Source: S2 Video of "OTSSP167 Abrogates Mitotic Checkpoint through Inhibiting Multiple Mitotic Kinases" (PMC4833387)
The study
The authors treat cultured human cells with OTSSP167, a small molecule developed as an inhibitor of the kinase MELK, and use live imaging and biochemistry to test whether and how it affects mitosis.

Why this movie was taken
MCF7 cells stably expressing mRFP-histone H2A (red, marks chromosomes) were blocked in mitosis with nocodazole, which depolymerises microtubules. The nocodazole was washed out and the cells were released into medium with 100 nM OTSSP167. A companion movie shows release into the solvent DMSO as control. This is a single panel centred on one cell, red fluorescence over grey phase contrast, 40x objective. The printed clock is hr:min:sec and runs from 00:02:35 to 00:43:52 over 12 frames, on average about 3.75 min apart (methods state 3 min). Filming began about 10 min after drug addition because of refocusing; what clock zero refers to is not stated. No scale bar.

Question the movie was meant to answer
After nocodazole is removed in the presence of OTSSP167, what do the chromosomes and the cell's shape do over time, and does the cell divide?

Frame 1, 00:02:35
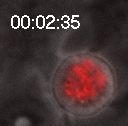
This MCF7 breast cancer cell is held in a prometaphase-like state: it is fully rounded, and its mRFP-H2A-marked chromosomes are condensed into a lumpy, irregular mass with no metaphase plate and no sharp nuclear outline. That fits a nocodazole block. Without microtubules there is no spindle to align chromosomes, and unattached kinetochores keep the spindle assembly checkpoint on. The checkpoint restrains APC/C, so cyclin B1 and securin persist, Cdk1 stays active, chromatin stays condensed and the actomyosin cortex stays tense and round.

Once nocodazole is washed out, microtubules normally regrow within minutes, a bipolar spindle forms, and kinetochores attach and align the chromosomes. Only then does the checkpoint fall silent, allowing sister separation, followed by furrowing between the two chromosome sets.

The experiment asks whether 100 nM OTSSP167 breaks this order. If the drug hits a kinase needed for checkpoint signalling or attachment correction, such as Aurora B, Mps1 or Bub1, the cell could leave mitosis without aligning or separating its chromosomes; if it impairs only spindle assembly, the arrest should persist. Drug had been present for roughly 10 minutes when filming began, yet the cell still looks mitotic. Microtubules and kinetochores are unlabelled, so spindle regrowth cannot be judged directly.

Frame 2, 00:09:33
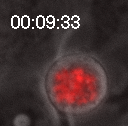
The cell is still in mitosis about seven minutes on, with no sign yet of alignment, sister separation or exit. Its mRFP-H2A chromosomes remain condensed clumps spread through the cell centre, as sharply separated as before, and the cortex is still smooth and round with no furrow. Together these suggest that Cdk1 activity is still high enough to hold both chromatin compaction and mitotic rounding.

The clumps occupy the same area, but their pattern has turned. Much of the new arrangement resembles the earlier one rotated by roughly 50 degrees, so the round, weakly attached cell or its whole chromosome mass has probably swivelled. Regrowing microtubules may be nudging individual chromosomes as well, but the clumps have not gathered toward a common plane. The whole cell has also shifted without changing shape, so that displacement says little about division.

The missing plate is not yet evidence of a drug effect: after nocodazole washout, cells also need time to rebuild a spindle and congress their chromosomes, and the DMSO companion cell is just as unaligned seven or so minutes into its own film.

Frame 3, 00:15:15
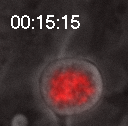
The cell remains in mitosis and has still built no metaphase plate, roughly 23 minutes into drug if this clip starts where filming did. Its chromosomes have started to draw together: the separate clumps now run into a more continuous mass, the gaps between them have become fainter by about a fifth, and the whole mass covers roughly a tenth less area. A blur from focus would make the mass larger, so this is real packing rather than a softer image. This time a simple turn of the cell does not explain the new pattern, so chromosomes have moved relative to one another, in the plane or in depth.

Regrowing microtubules could be gathering the chromosomes, as they would before alignment. Chromosomes sticking to each other as mitosis ends is the other possibility. The mass has not narrowed toward a plane or split in two.

The cortex is perhaps slightly oval but shows no anaphase-like elongation, furrow, blebbing or respreading, so Cdk1 activity is probably still high. An active checkpoint could explain this, but so could the time needed to degrade cyclin B1 after the checkpoint fails. These frames cannot separate the two.

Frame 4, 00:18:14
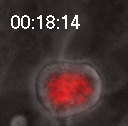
The cell's cortex has changed shape clearly for the first time, while its chromosomes still have not separated. In three minutes the cell has gone from nearly round to clearly oval, about 1.2 times longer than wide, and the side facing the boundary between its neighbours has flattened, with a very shallow dip.

The mRFP-H2A chromosomes have almost stopped rearranging: their pattern is nearly the one seen three minutes ago, slightly tighter and with fainter gaps. They form one lumpy block with no plate and no two sets moving apart. A spindle that was congressing chromosomes should keep reshuffling them, so this stillness gives no support to active alignment, although three minutes is short.

If this is the start of mitotic exit, falling Cdk1 activity would be changing where the RhoA activator Ect2 works. In HeLa cells Ect2 already keeps the mitotic cortex stiff and is then recruited to the midzone at anaphase, where it repositions RhoA (PMC3763371). Normally anaphase precedes the local contraction; here it would be starting over unsegregated chromosomes, as expected if the drug overrides the checkpoint.

One flattened side is not yet a furrow, however. Pressure from neighbours or a transient cortical bulge could produce it, so the test is whether the dip deepens.

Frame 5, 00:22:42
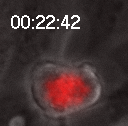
The cell now appears to be leaving mitosis without having separated its chromosomes. The shallow dip seen four and a half minutes ago has deepened into an indentation of about a twelfth of the rounded cell's diameter, between two bulging shoulders, and the opposite side has flattened obliquely. Persistence and deepening make a passing bulge or pressure from neighbours less likely, and favour active actomyosin contraction, probably driven by RhoA. The shoulders, one small and bleb-like, would be where cytoplasm is pushed against less contractile cortex. Without an anaphase spindle to position it, contraction may be placed poorly, which could explain why the ingression is lopsided.

The mRFP-H2A chromosomes have packed into a single tighter block directly beneath the indentation. Its area has fallen by nearly a fifth since the scattered clumps of 00:09:33, the gaps between chromosomes have half faded, and its outer edge is still firm, so defocus and decondensation are both poor explanations. In other cells chromosomes clump together at mitotic exit before they decondense, and inhibiting Cdk1 is enough to induce this (PMC8786303). Spindle forces gathering chromosomes could look similar, but no plate and no two sets moving apart are visible. Checkpoint override fits this sequence, but the frames cannot identify the kinase involved, and a complete furrow has not formed.

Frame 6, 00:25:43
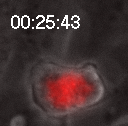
The cell keeps contracting its cortex around undivided chromosomes, but the change is slower in this interval. The cell has lengthened slightly across the axis of the dip, and the shoulder that was small and bleb-like is now broader and better defined. Blebs in other cells usually retract within a minute or two, so its persistence suggests a sustained imbalance of cortical tension, with cytoplasm pushed out beside a contracting zone. The indentation is wider but no deeper, and the opposite side is flattened without a matching cleft, so contraction is still lopsided rather than a closing ring.

The mRFP-H2A mass remains one block spanning the cell beneath the dip, and it has stopped tightening: its area is up by about 6 percent, partly toward that shoulder. The shape change may have carried it there, since no second set is moving away. A bright central band beside a dimmer patch can now be made out, and the chromosomes otherwise keep their places. With the chromatin still there, a furrow would have to cut through or push it aside. No nuclear outline is visible, and one small increase in area does not yet show decondensation.

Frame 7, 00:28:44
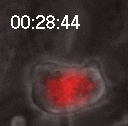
The cell's one-sided contraction has stalled rather than progressing to a cleavage furrow, while its chromatin has begun to swell. The dip is broad and no deeper than three minutes ago. The shoulder beside it has lost its crisp edge, with its dense cytoplasm drawn back and only a faint outline left beyond it, and there is still no matching cleft on the opposite side. Cytoplasm is probably flowing back as tension evens out there, or that part of the cell is thinning. Without separated chromosomes and an organised anaphase midzone to keep RhoA focused, contraction may be hard to maintain in one place.

The mRFP-H2A chromosomes remain one block with no second set and no cut through it, but the block has grown for a second interval and is now about 14 percent larger than at 00:22:42. It has dimmed as it grew, so the same chromatin is being spread over more area, as expected if it is starting to decondense or is flattening with the cell.

A thin fringe may extend from the lower flank, which could be the start of respreading. The chromatin still shows no nuclear outline, so exit is likely rather than proven.

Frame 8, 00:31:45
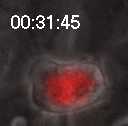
The cell's cortex is still active, but it is remodelling around undivided chromosomes rather than cleaving, and its chromatin keeps swelling. At the chromatin-poor end, cytoplasm has pushed outward into a broad, soft-edged shoulder, while the opposite shoulder has become a smoother curve. The dip between them has not cut inward and looks, if anything, shallower, and the far side still has no matching cleft. Bulging seems to be shifting around the cell, as expected if RhoA activity is not held in place by an anaphase midzone.

The swelling shoulder has lost its crisp phase edge, which could mean the cell is flattening and beginning to respread, although local defocus would also soften it. The fringe on the lower flank has not grown into a clear lamella.

The mRFP-H2A mass remains one block that is expanding without rearranging: its internal pattern is the same, enlarged, and its area is now about 23 percent above its smallest, with a less sharp edge and lower brightness. Total signal is holding steady, so this is spreading of the same chromatin rather than bleaching. Decondensation is becoming a good explanation, helped by flattening of the cell, and exit without segregation remains the best reading. No nuclear outline is visible.

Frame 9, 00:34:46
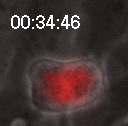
The cell is relaxing and flattening over its undivided, still-swelling chromosomes, and makes no productive furrow. The chromatin-poor shoulder has regained a clear edge, so its earlier softness was weak evidence for spreading. The opposite shoulder has softened, which leaves a broad, shallow dip between two more equal bulges. The dip has not cut deeper, and the far side still has no matching cleft. This supports cortical activity that shifts around the cell rather than a ring closing at one site. The cell now covers perhaps a tenth more area than when it was round.

At the chromatin-rich end, the sharp rim has given way to a diffuse, doubled margin reaching slightly further out. A thin skirt of cytoplasm re-adhering as mitotic rounding fades could produce this, though a focus change could too.

The mRFP-H2A mass keeps its internal pattern, a brighter central band beside a dimmer patch, but the whole pattern is enlarging, by another 8 percent in three minutes and by about a third since 00:22:42. The chromosomes are therefore loosening in place, not being moved by a spindle. Defocus would soften the edge but would not enlarge the mass this much. No sister sets are separating, and there is still no nuclear outline.

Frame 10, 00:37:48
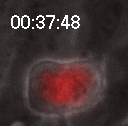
The cell has settled into a quieter phase: it is neither dividing nor returning to the tight sphere of its arrest. The chromatin-poor end has smoothed into one full, rounded contour, and the dip persists without cutting deeper, still with no matching cleft opposite. Cortical contraction therefore seems to be weakening or spreading out rather than organising into a ring, as might be expected without an anaphase midzone to hold RhoA in one place.

At the chromatin-rich end the diffuse, doubled margin has lasted a second frame. That makes a thin, re-adhering skirt of cytoplasm somewhat more likely, but it has not advanced into a lamella.

The mRFP-H2A mass remains a single block that keeps its bright band and dim patch while growing by another 7 percent, to about 40 percent above its smallest size. Its fine, clumpy texture is fading further, although the broad dim patch persists. No spindle force is visibly pulling chromosomes apart. Together these favour chromatin that is decondensing and flattening in place; the lasting dim patch means that it does so from an unevenly packed mass. A nuclear envelope remains unproven, since no outline is visible.

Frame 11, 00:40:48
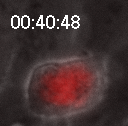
The cell has now let its dip relax almost completely, so the contraction that began over the chromosomes has ended without cleaving it. The shoulder at the chromatin-poor end has sunk, leaving that side as a nearly straight, sloping edge with only a trace of the concavity. Actomyosin there has probably lost tension, as expected if RhoA is not sustained by an anaphase midzone, although another shift of contraction around the cortex could look the same.

At the chromatin-rich end, the diffuse, doubled margin has lasted a third frame and lies at most slightly further out. That modestly strengthens the case for re-adhesion as mitotic rounding fades, but there is still no clear lamella.

The mRFP-H2A chromosomes remain one block with the same bright band and dim patch, so they are neither congressing nor separating. The block is still enlarging, though more slowly, and is now nearly half as large again as at its tightest, with a softer edge and little fine texture left. Swelling of the chromatin while the cortex relaxes is what mitotic exit should look like, so exit without segregation is now well supported. A reformed nucleus is not, because no nuclear outline can be seen.

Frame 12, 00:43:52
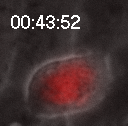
The cell ends the movie relaxing and respreading, with its chromosomes in one swollen block. The last trace of the dip is gone: the cortex over the chromosomes now runs as one smooth, gently convex sloping edge. This favours loss of local actomyosin tension over my alternative of contraction merely moving elsewhere, since no new indentation has appeared.

At the chromatin-rich end, the doubled margin has opened into a wider grey zone of cytoplasm with a fainter, more angular outer edge lying further out. The dense cytoplasm around the chromatin has also faded, and the cell covers roughly a third more area than when it was round. After four frames of persistence and now outward movement, re-adhesion as Cdk1 activity falls is more likely than defocus.

The mRFP-H2A block keeps its bright band and dimmer patch. It is about 50 percent larger than at 00:22:42 and about 40 percent dimmer, with nearly unchanged total signal, so the chromatin has spread out rather than bleached. Decondensation together with flattening is the likeliest cause, although there is still no clear nuclear outline. Over about 41 minutes this cell showed no plate, no sister separation and no completed furrow. Checkpoint override fits; cyclin B1 and a nuclear envelope marker would test it.

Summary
Nocodazole holds cells in mitosis because unattached kinetochores keep the spindle checkpoint on, which sustains Cdk1 activity, condensed chromatin and a round, tense cortex. After washout, a spindle should normally rebuild and align the chromosomes before sisters separate and a furrow forms.

This MCF7 cell stayed round or nearly round with clumped mRFP-H2A-marked chromosomes from 00:02:35 to 00:15:15. Its chromosomes packed together into one block, nearly a fifth smaller by 00:22:42. Meanwhile the cell became oval at 00:18:14, and a one-sided indentation was clear by 00:22:42. The dip never became a closing furrow; it shallowed after about 00:28:44 and had almost vanished by 00:40:48.

From 00:25:43 the chromatin block swelled steadily without rearranging, ending about 50 percent larger than its smallest size, with its fine texture largely gone. By 00:43:52 the cell was a smooth oval covering roughly a third more area than at the start, and spreading. The likeliest reading is mitotic exit without segregation: chromosomes cluster, the cortex contracts briefly, then chromatin decondenses and the cell flattens. Cdk1, RhoA and microtubules were not imaged.

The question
In OTSSP167, this cell's chromosomes neither aligned into a visible plate nor separated, and the cell did not divide during filming. It went from round (00:02:35) to oval (00:18:14), contracted unevenly (00:22:42 to 00:37:48), then relaxed and respread (00:40:48 to 00:43:52), while its chromatin packed, then expanded.

The companion movies sharpen this. The DMSO cell stayed round, drew its chromosomes together, separated sisters about 37 minutes after its first frame and furrowed from both sides by about 46. The drug-treated cell changed shape 16 to 20 minutes into its own film, with no anaphase, although the two clocks may not share a zero. Failure to divide within 41 minutes alone would be weak evidence; exit-like changes without anaphase are stronger. With nocodazole still present, the DMSO cell stayed round for three hours, whereas the OTSSP167 cell also packed its chromosomes, became oval, then swelled its chromatin and flattened. Exit in the drug therefore does not need microtubule regrowth, which favours checkpoint override over a spindle defect alone.

Limits remain. No nuclear outline formed here, and flattening of the cell may account for part of the chromatin expansion. Total signal fell only about 6 percent, so bleaching is minor, and blurring does not reproduce the growth in area. A brief plate seen face-on could be missed. Each movie follows one main cell, and none identifies the kinase; OTSSP167 is a promiscuous inhibitor (PMC5605198), so MELK need not be the target.

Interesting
First, the cortex contracted on one side without anaphase, then relaxed. RhoA may have been activated but not held in place without a midzone; inhibition of Aurora B could also weaken furrowing. I am confident of the shape change, but not of its cause. A RhoA biosensor, myosin imaging and histone H3 Ser10 phosphorylation, with and without MG132 to block cyclin B1 degradation, would test this.

Second, the chromosomes packed before they swelled. Much of the earliest rearrangement looks like rotation of the whole mass, but by 00:15:15 they were drawing together, and a bright band and dimmer patch persisted from about 00:25:43 while the block enlarged. Chromosomes are known to cluster at mitotic exit, and Cdk1 inhibition induces this (PMC8786303). The same packing occurred in OTSSP167 with nocodazole present, so a spindle is probably not needed. Confidence is moderate. Ki-67, BAF or lamin markers would help.

Third, spreading was clearest at the chromatin-rich end. Retained adhesions or neighbour contacts there may guide re-adhesion. Confidence is low from one cell and one focal plane. Paxillin imaging in isolated and crowded cells could test it.

